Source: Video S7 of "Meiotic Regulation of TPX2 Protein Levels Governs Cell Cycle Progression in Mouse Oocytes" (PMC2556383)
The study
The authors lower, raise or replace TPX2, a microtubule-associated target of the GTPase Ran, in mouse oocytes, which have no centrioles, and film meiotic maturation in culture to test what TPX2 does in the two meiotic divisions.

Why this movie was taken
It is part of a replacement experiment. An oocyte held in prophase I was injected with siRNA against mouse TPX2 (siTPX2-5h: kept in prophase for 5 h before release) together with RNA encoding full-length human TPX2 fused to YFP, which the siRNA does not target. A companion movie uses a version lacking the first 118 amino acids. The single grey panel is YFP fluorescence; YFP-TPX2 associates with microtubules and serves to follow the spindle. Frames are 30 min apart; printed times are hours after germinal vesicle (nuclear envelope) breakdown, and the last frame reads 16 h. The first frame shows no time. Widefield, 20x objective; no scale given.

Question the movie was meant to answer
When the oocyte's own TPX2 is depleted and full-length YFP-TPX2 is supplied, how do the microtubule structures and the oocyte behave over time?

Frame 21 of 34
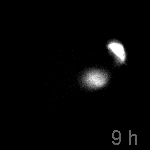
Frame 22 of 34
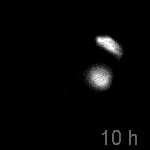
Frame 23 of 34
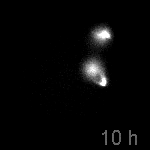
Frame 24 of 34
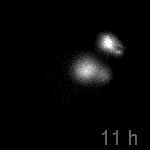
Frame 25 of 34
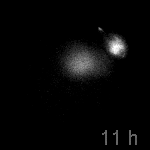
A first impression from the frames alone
YFP-TPX2 survives the first meiotic exit, then rises in the oocyte while it declines in the polar body. Seen: both masses stay bright across the probable division. The retained array later becomes a large saturated oval, while the polar body array dims, most clearly after frame 31; the earlier notes put the oocyte gain from 9 to 14 h at roughly twofold. Known: somatic cells normally destroy TPX2 at mitotic exit through APC/C-Cdh1. Inference: the oocyte may shield TPX2 between the two divisions and keep translating it to load the meiosis II spindle, while the polar body lacks supply or degrades it. The fusion comes from injected RNA, so the regulation may be post-translational rather than in its natural mRNA. Focus, tilt and saturation limit the measurement.

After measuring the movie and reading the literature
Spindle protein persists between two egg divisions
In two filmed mouse eggs, a fluorescent spindle protein, TPX2, mostly stayed on the microtubules through the first division and then built up in the egg but not in the small discarded cell; the source paper already reports that TPX2 persists and rises.

The causal half of the idea, that the oocyte shields and the polar body degrades TPX2, could not be tested: no movie has a synthesis block, a proteasome block, a degron mutant or a stable reference protein. What can be tested is whether bound YFP-TPX2 persists and then diverges.

Somatic cells destroy TPX2 as they leave mitosis. A mouse oocyte leaving meiosis I must build another spindle at once. In the two dividing oocytes filmed with YFP-TPX2 (2 of 2), both separating arrays stay bright. Persistence is not perfect: total signal dips about 15% at division in each, through partial loss or focus.

In the main movie the two halves start equal (62k and 60k at frame 21) and the oocyte reaches 129k at frame 31. The late bright oval is a poorer witness. The array spreads and dims, then shrinks from 600 to 232 pixels at half maximum and clips. With a strict black level the gain up to frame 29 vanishes, although the gain to frame 31 remains. The polar body loses most signal by frame 27, to 40k; after frame 31 it mainly loses peak brightness while changing shape.

Video S1 is unsaturated and shows the polar body in transmitted light. Across eight background and mask settings, its oocyte signal rises 1.3-2.0 fold after division and its polar body falls 7-55%; another segmentation finds the polar body flat. So failure to rise repeats; the size of any decline is unknown, and its growth with tighter masks suggests dispersal. Signal also climbs in S2 and S8, with no completed division visible, as expected from injected RNA. GFP-tubulin in S3 regrows 1.4-1.5 fold on the oocyte spindle, so ordinary regrowth contributes, though tubulin stays far below its earlier level while TPX2 exceeds its own.

I think most TPX2 escapes destruction at meiosis I exit and goes on accumulating in the oocyte, while the tiny polar body lacks supply. The first part is seen; the reason is inferred. Fig 1D shows TPX2 still on the polar-body array at metaphase II.

The paper got there first. Its Discussion says TPX2 'does not drop after meiosis I exit, reaching its maximum levels in meiosis II only', and Fig 1B shows it for the endogenous protein. PMC9769001 agrees. Fig 5B stops at 10 h and gives no intensities. Only the oocyte-to-polar-body comparison is unreported in what I read, and it rests on two oocytes with ordinary explanations available.

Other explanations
Rivals overlap, so likelihoods are of contributing.
1. Rotation, focus and display clipping (about 60% to explain most of the bright oval at f31-34 and late PB dimming; about 15% as sole cause). For: peak and area trade off, PB shape changes almost every frame, S5 chromosomes go out of focus late. Against: rise also in unsaturated S1. My sharpness index showed no clear change at f31 (0.23, 0.24, 0.23), so it neither proves nor excludes refocusing.
2. General meiosis II spindle regrowth (about 40%). For: S3 tubulin 1.4-1.5x. Against: in S3 the regrown tubulin signal stays far below its pre-division level, whereas TPX2 exceeds its own; total TPX2 rises on the blot.
3. Degradation of TPX2 in the PB, e.g. APC/C-Cdh1 (about 12%). For: PB falls about 40% here and in 8 of 8 S1 settings. Against: flat by S1 watershed; loss grows from 7% to 55% as the mask tightens, as expected if the array disperses rather than vanishes; TPX2 is plentiful on the PB array at MII in Fig 1D.
4. Bleaching alone (under 10%): would dim both sides; could add to the PB fall.

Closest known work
PMC2556383 (source, opened): same persistence through meiosis I exit and MII maximum, endogenous protein; does not compare oocyte with PB. PMC9769001 (opened at matched passages): mouse oocyte blots, TPX2 rises overall, MI not significantly different from anaphase/telophase I, MII significantly above anaphase/telophase I; endogenous, no PB measure in passages read. PMC6326793 and PMC8191758 (not opened, abstracts only): translational activation during mouse oocyte maturation, not TPX2. Left as new: only a per-compartment comparison of bound YFP-TPX2 in two oocytes; no search hit reported it, on titles and abstracts only.

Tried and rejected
Thresholded components did not separate compartments reliably. Watershed mis-split main frame 30 and S1 frames 34-35; those values were discarded. An earlier single-setting S1 figure of about 2.1x (16.7k to 34.5k) was replaced by eight settings, which gave 1.3-2.0x and exposed the ~15% dip at division. A sharpness index did not decide the focus question. S3 tubulin used fixed boxes, with cytoplasm subtracted, so is semi-quantitative. Compartment totals could not be measured because the main movie's background is clipped.

